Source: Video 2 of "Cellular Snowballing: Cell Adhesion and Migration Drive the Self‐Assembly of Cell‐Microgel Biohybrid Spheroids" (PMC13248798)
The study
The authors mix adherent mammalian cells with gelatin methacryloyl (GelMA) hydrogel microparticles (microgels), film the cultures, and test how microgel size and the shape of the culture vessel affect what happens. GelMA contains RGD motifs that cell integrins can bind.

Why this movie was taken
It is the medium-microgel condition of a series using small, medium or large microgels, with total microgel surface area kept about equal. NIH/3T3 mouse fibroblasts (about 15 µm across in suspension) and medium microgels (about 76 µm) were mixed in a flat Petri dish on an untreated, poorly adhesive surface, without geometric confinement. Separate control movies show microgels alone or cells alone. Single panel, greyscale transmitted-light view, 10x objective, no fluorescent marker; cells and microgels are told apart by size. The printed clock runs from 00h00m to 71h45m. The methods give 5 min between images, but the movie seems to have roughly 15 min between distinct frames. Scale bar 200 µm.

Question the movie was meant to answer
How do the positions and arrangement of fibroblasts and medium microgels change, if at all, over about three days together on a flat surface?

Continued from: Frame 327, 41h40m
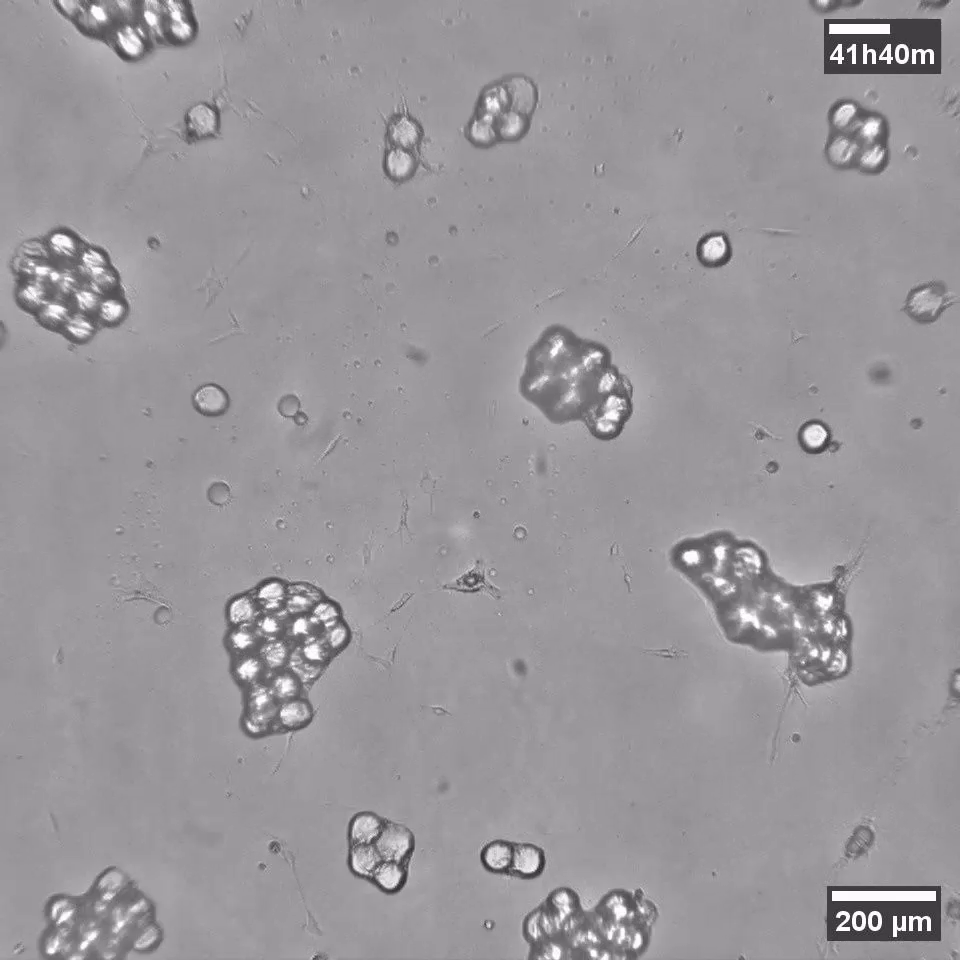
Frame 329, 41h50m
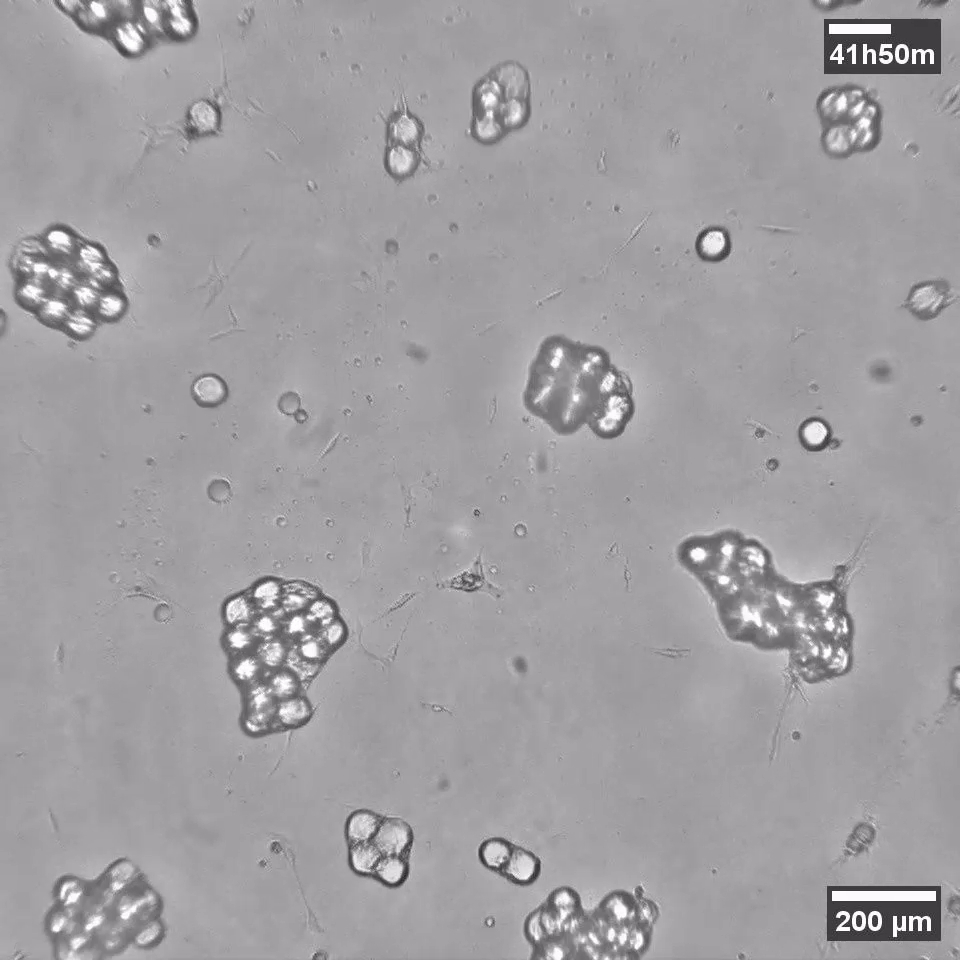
The fibroblasts keep the aggregates intact while several pivot or roll; no groups join or break apart in these ten minutes. In the central aggregate, the large body turns about its side lobe, which hardly moves, so the cells joining them probably form a flexible hinge. The whole becomes about 20 µm shorter, but tilting could account for that as readily as myosin-driven contraction.

The upper-right cluster shifts about 35 µm and again shows more than four gels, supporting the earlier reading that it rolled rather than lost members. The bottom pair turns by roughly 20° with its gels still touching, so it is less fixed to the dish than its previous stillness suggested.

In the right-hand aggregate, the free arm draws in by about 15 µm while the end beside the dish-reaching processes stays put, as expected if cells anchor that end. The tethered upper pair also barely moves. What turns the untethered groups is not shown: cells pushing or pulling from beneath, or slight flow, could do it, but gels without cells never turn or shift in the matching control. Cell bonds keep each group together either way.

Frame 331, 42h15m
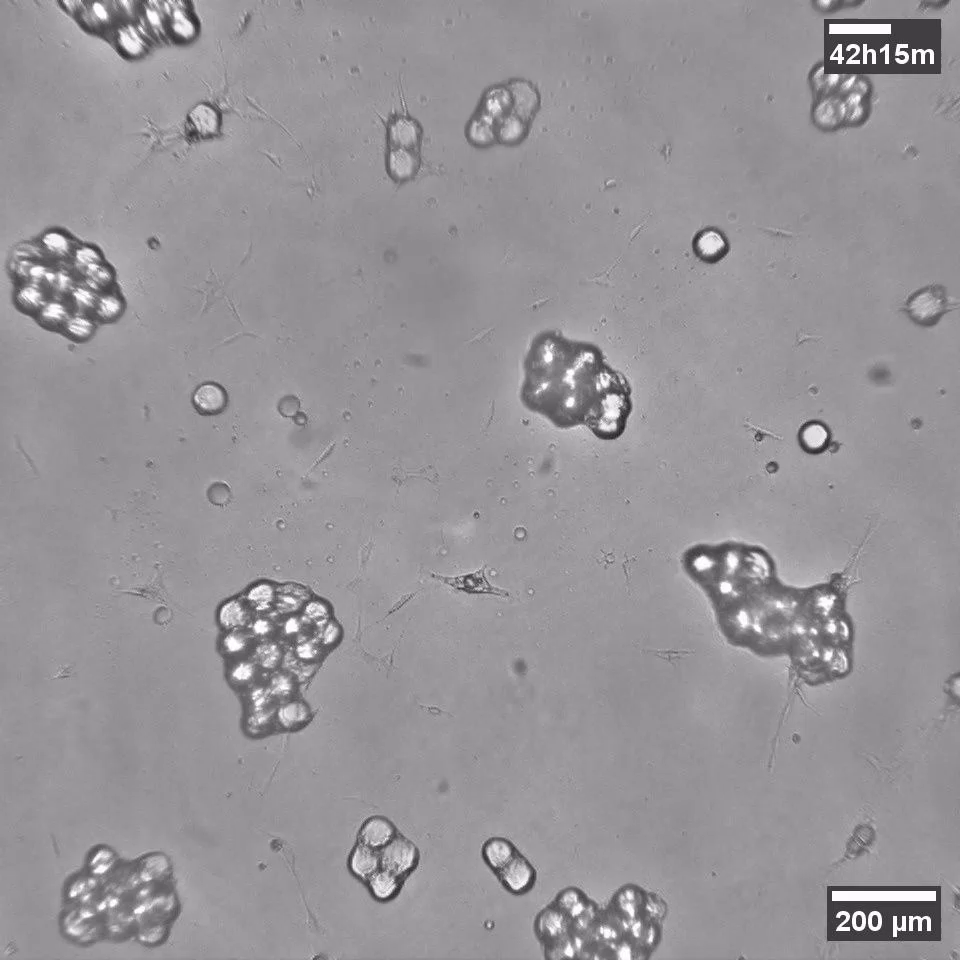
The fibroblasts are still holding each aggregate together while the loose groups turn; none join or break apart. The four-gel group, the bottom pair and the upper cluster beside the tethered pair each rotate clockwise by roughly 25–40°, and the lower-left aggregate appears to turn the same way. A shared turning direction could mean weak swirling flow, but the groups shift in different directions and gels without cells stay still in the matching control. Independent tugging by cells beneath each group, happening to agree for a few minutes, is at least as likely.

Anchored groups move differently. The right-hand aggregate's free arm dips about 20 µm toward the dish-reaching processes while its lower end stays fixed. The tapered body shifts about 10 µm at its wide end, but its narrow end, beside thin processes, hardly moves.

Dish-attached cells are also active: the angular fibroblast below the central aggregate stretches from about 120 to 145 µm, mostly after 42h05m, becoming more spindle-shaped. It probably extends along one axis through actin-driven protrusion, yet touches no gel.

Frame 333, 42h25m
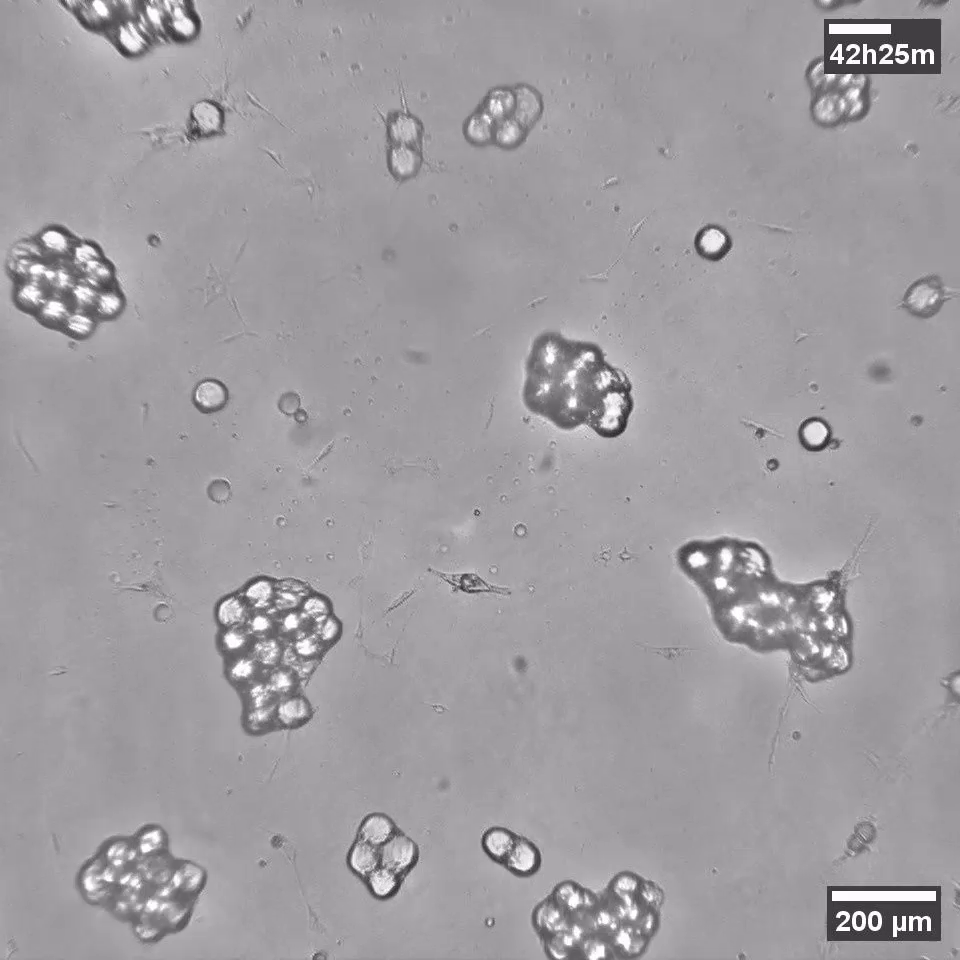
The fibroblasts still hold every aggregate together, and no groups join or break apart, but the untethered groups no longer turn in step. The lower-left aggregate rotates clockwise by about 40° and shifts roughly 45 µm while its gels keep their arrangement, so its cell bonds can probably carry this motion as a unit. The bottom pair reverses, turning just under 20° counterclockwise, whereas the four-gel group beside it hardly turns. A shared swirl therefore looks unlikely; tugging by cells beneath or beside each group, together with uneven grip on the dish, fits better.

The anchored tapered body and tethered upper pair barely move. The right-hand aggregate's free arm moves back outward by only about 10 µm, so its earlier dip was not lasting contraction.

The angular fibroblast below the central aggregate loses its side process and narrows into a spindle, probably by retracting that process as it polarises along its long axis.

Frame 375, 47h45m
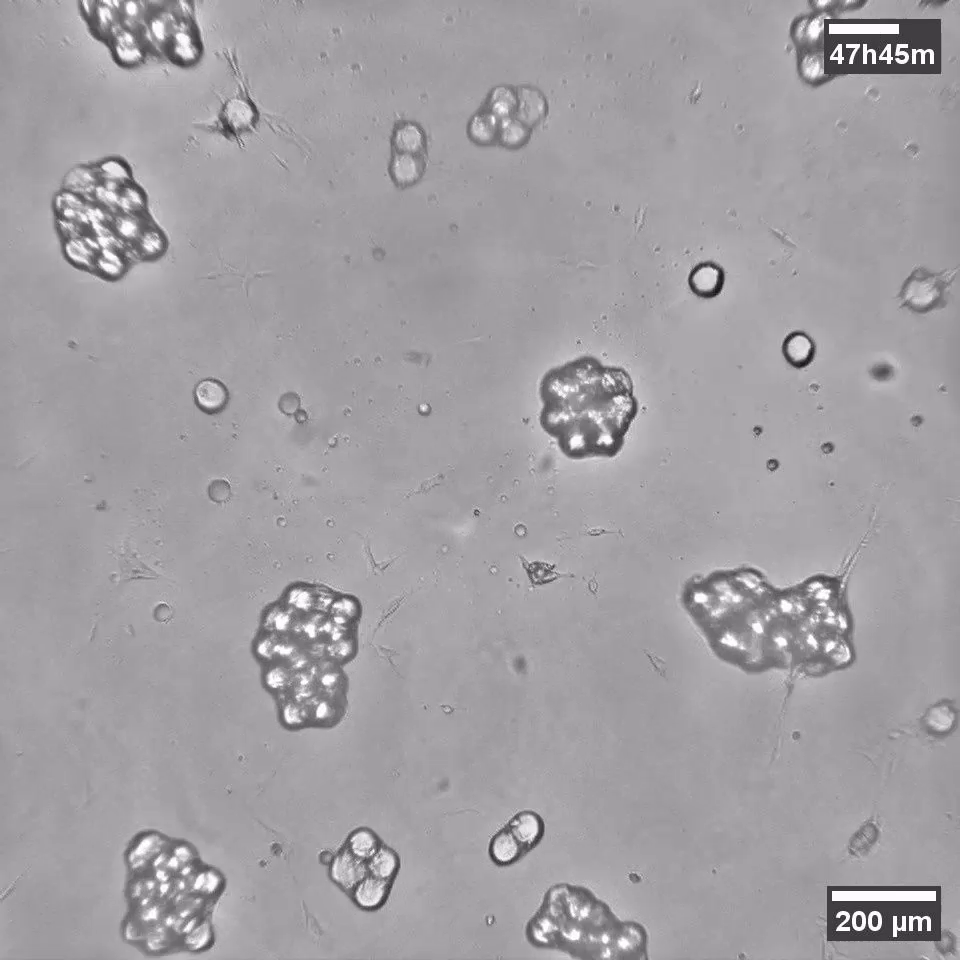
The fibroblasts are reshaping existing aggregates without joining or breaking any. In the right-hand aggregate, the free arm sinks, about 60 µm over the five hours, while processes still hold the opposite end to the dish. The whole shortens by roughly a tenth. This slow change fits sustained, probably myosin-driven, contraction better than drift. The central aggregate also rounds up and its side lobe blends in, but it turns repeatedly, so tilting may contribute.

Other moves are abrupt. After 46h05m the tapered body narrows and its thin end shifts about 60 µm, probably rolling as a tether gave way; earlier notes overstated its anchorage.

Dish-attached cells remain active: the upper-left gel moves about 60 µm, mostly by 44h15m, and ends amid radiating processes, suggesting hauling. The angular fibroblast crawls about 130 µm, drawing in its spindle ends as it repolarises.

Two smooth gels roughly halve their separation without a visible bridge between them. Most of this is the work of one gel, which had held its place even when an aggregate passed over it: it comes loose at about 45h30m, leaves a small round body behind and moves about 170 µm, its edge meeting a small triangular dish fibroblast around 46h45m. That cell may have pulled it, though no process is seen joining them beforehand.

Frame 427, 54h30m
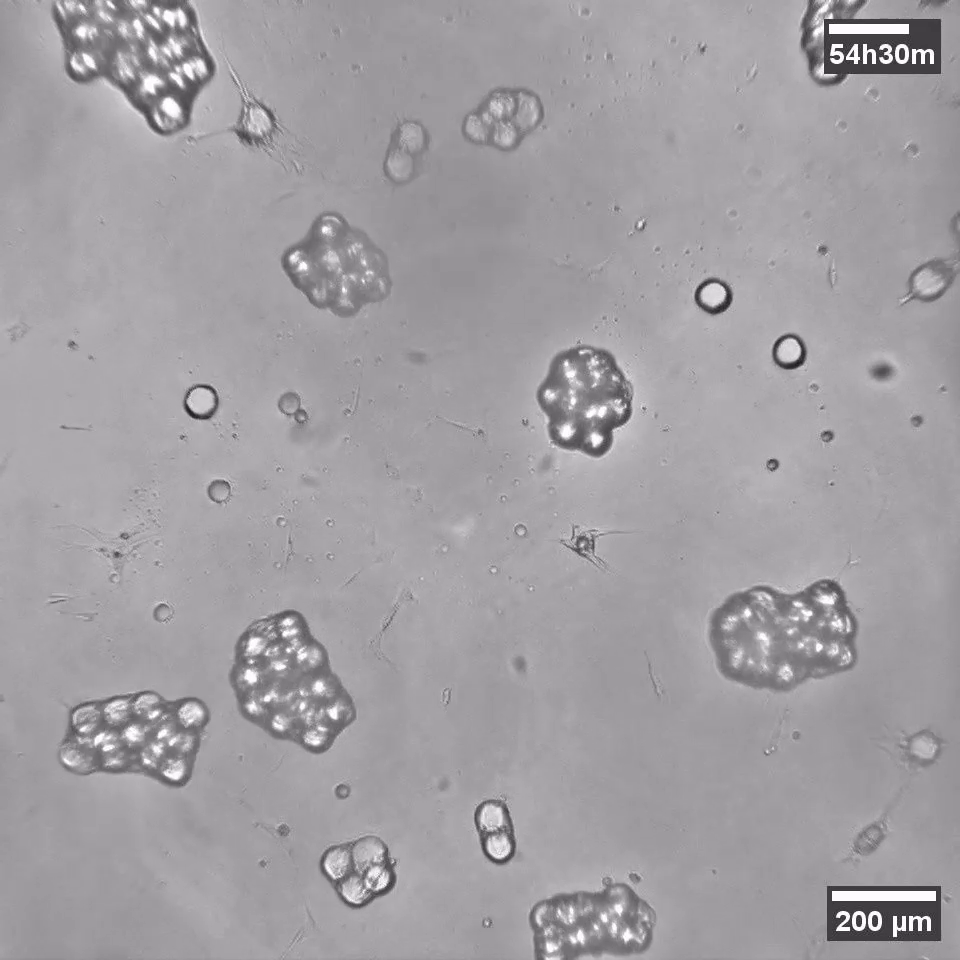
The fibroblasts are still bridging and drawing gels together over long distances. At lower right, a gel with radiating processes moves about 65 µm toward a smaller rough-edged body that stays put, mostly by 49h55m, narrowing their separation from about 270 to 200 µm. A thin process now runs between them, so cell traction is likelier than drift.

The right-hand aggregate shortens by nearly a fifth, from about 360 to 295 µm. Most of this comes in under an hour, between about 49h00m and 49h45m, as its upper long process shrinks back, its free arm draws in and its notch becomes shallower; afterwards its length hardly changes. Thin processes still reach the dish at 51h15m and the opposite end hardly moves, so it remains anchored. Loss of a tether may have let stored tension close the arm quickly.

A compact upper-left aggregate travels about 440 µm. A star-shaped dish fibroblast lies against its leading edge, processes touching, by about 48h45m, and is not seen again once the aggregate has crossed it, then the aggregate nearly stops after 51h15m. The cell may have been picked up and may have pulled; the fastest stretch, about 5 µm per minute, suggests rolling or recoil as well.

The lower-left aggregate also jumps, after 53h15m, to about 50 µm from the tapered body without joining it. At upper left, a tethered gel's process reaches close to an incoming aggregate; capture remains unproven.

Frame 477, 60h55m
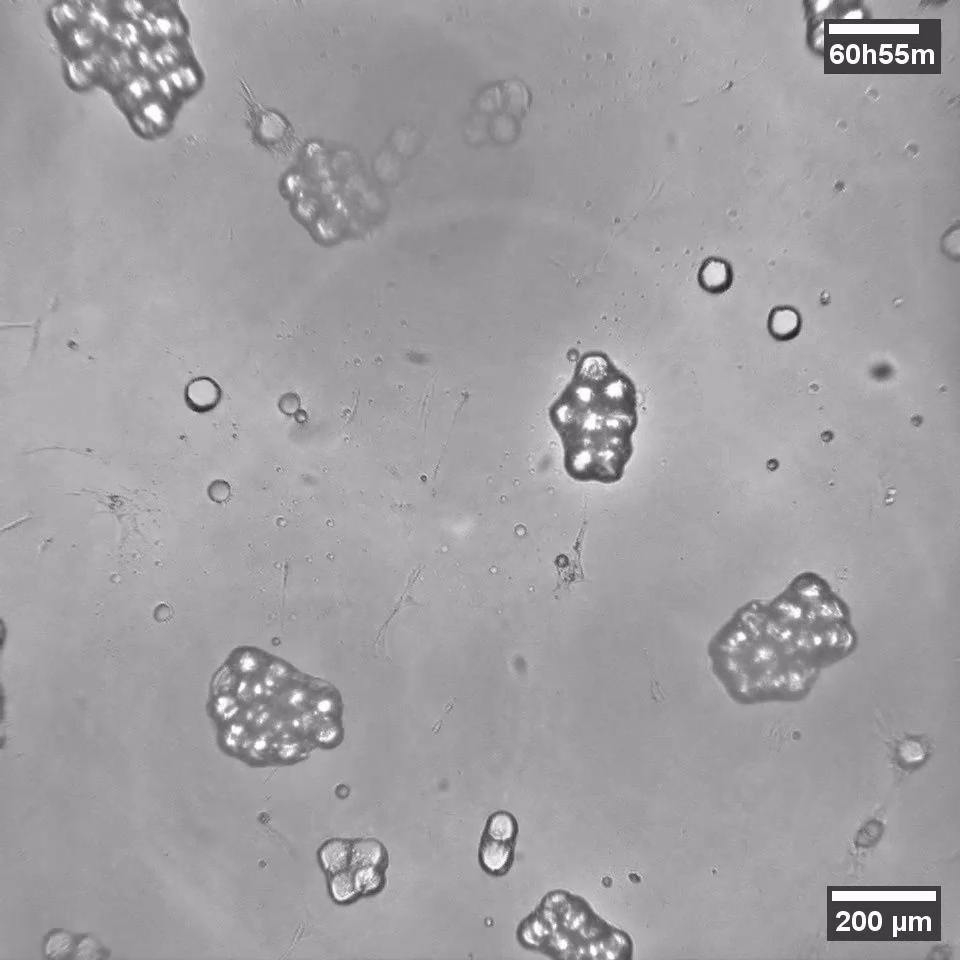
The fibroblasts are drawing gels together at upper left, probably by bridging and pulling. The compact aggregate, which seemed arrested, moves about 135 µm from roughly 56h45m. Processes fanning from the tethered gel reach its edge by about 59h15m, and over the next hour the gap shortens sharply until strands span what remains. The gel shifts about 25 µm toward it and away from its other neighbour. Bridging before the final approach makes traction the likeliest cause, although tension was not measured. The aggregate now also lies beside the upper pair, though blur hides whether they touch. At lower right, the gel and rough-edged body close from about 200 to 170 µm along the process between them, strengthening the case for pulling.

The lower-left aggregate drifts out of view without joining the tapered body, so proximity again fails to secure a bond. The central aggregate becomes longer without changing much in width after 57h40m, probably through rolling; its earlier rounding was therefore weaker evidence of contraction than suggested.

Below it, the angular fibroblast withdraws its processes by 56h45m, then extends one toward the aggregate, still about 70 µm short. A round body that had sat on the cell lies beside it by about 60h30m. The cell shows no visible daughters, so repolarisation is likelier than division.

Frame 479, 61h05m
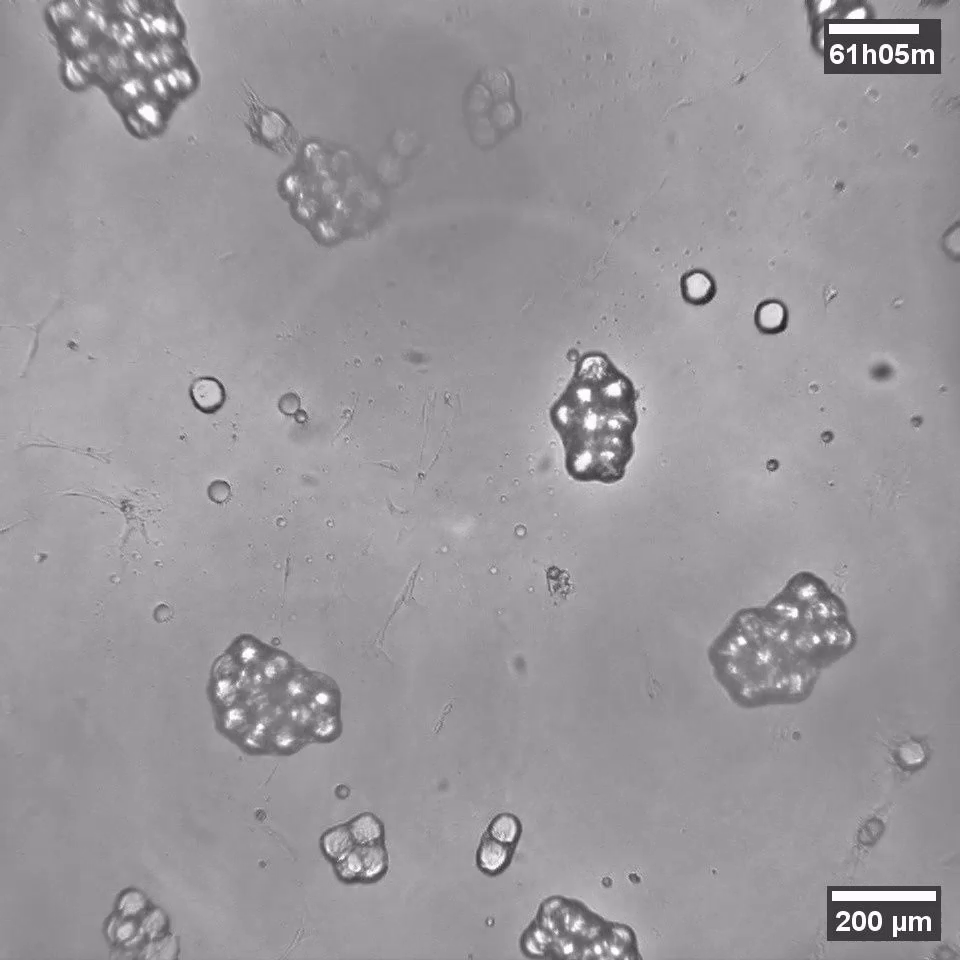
The fibroblasts keep the aggregates intact while loose groups still move; no new fusion or break is clear. The main cell event is below the central aggregate: the angular fibroblast withdraws its roughly 100 µm process into a granular patch about 50 µm long. It never reached the aggregate, so its extension was probably exploratory or poorly anchored. Release of adhesions and actomyosin recoil could explain the speed; early detachment or death is also possible, since the patch looks irregular rather than smoothly rounded as a mitotic cell would.

The four-gel group shifts about 40 µm and turns counterclockwise as the bottom pair turns clockwise, so separate cell tugging or uneven grip fits better than shared rotation. The two smooth gels each move 30–40 µm without visible bridges; gels without cells hold still in the matching control, so unseen cells beneath them may be responsible. A gel cluster comes further into view at lower left.

The process-bearing gel and its neighbouring compact aggregate hold position with strands still spanning the short gap between them, consistent with a bridge under tension.

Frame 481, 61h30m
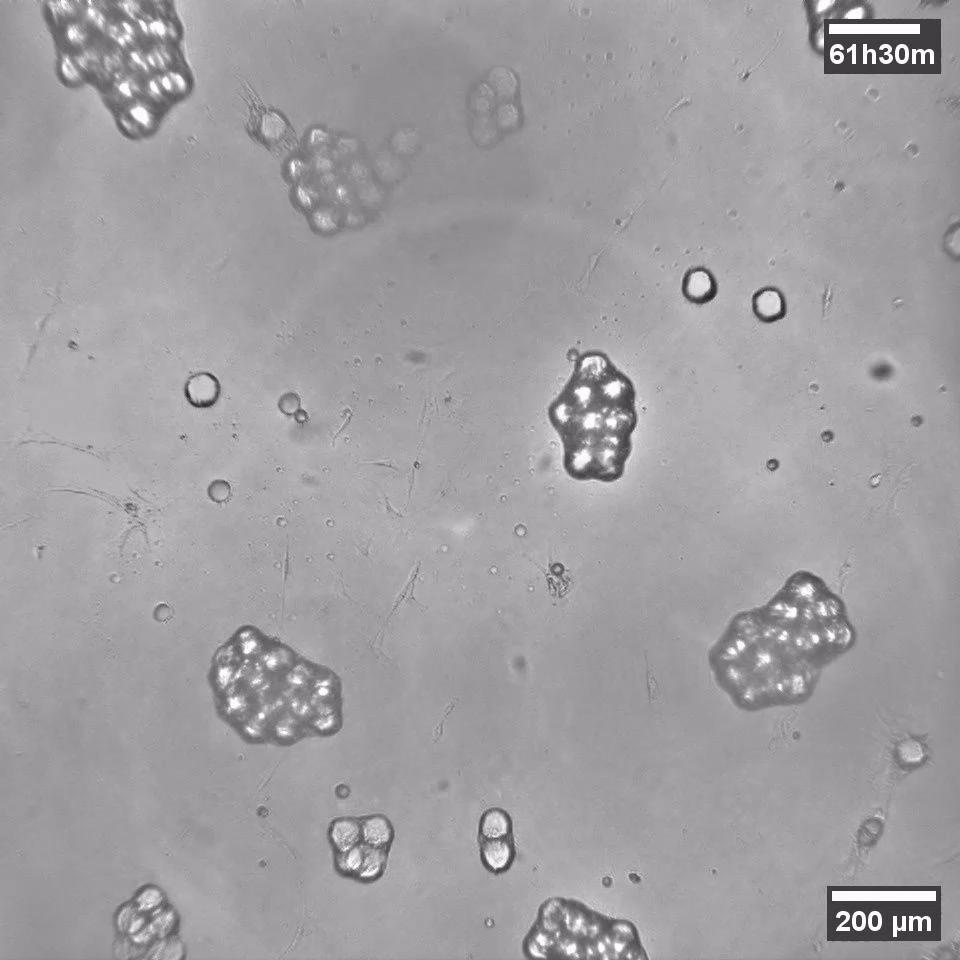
The fibroblasts keep every aggregate intact, and the clearest movements are reversible turns rather than assembly. The four-gel group swings about 20° clockwise and undoes most of its previous turn; the bottom pair turns about 25° counterclockwise, more than undoing its own. All gels still touch. Rocking in opposite directions fits local tugging and uneven grip, while the cell bonds hold each group together.

The compact upper-left aggregate turns and shifts about 20 µm, mostly after 61h20m, while the process-bearing gel stays still. Strands still reach from that gel to the aggregate's edge, so the link is probably a flexible one that lets the aggregate pivot. Individual gels in the aggregate are now easier to distinguish, probably because it rolled. On its far side it now meets the upper pair.

Below the central aggregate, the withdrawn fibroblast stays a granular patch with fine threads beside it, probably retraction fibres. The round body at its side, roughly 20 µm wide, was already there before the process withdrew, so it is not a new bleb or sign of rounding. Incomplete detachment is possible, death cannot be excluded, and no daughter cells are visible.

A small triangular fibroblast near the smooth gels narrows into a spindle by 61h20m, so dish-attached cells are still repolarising.

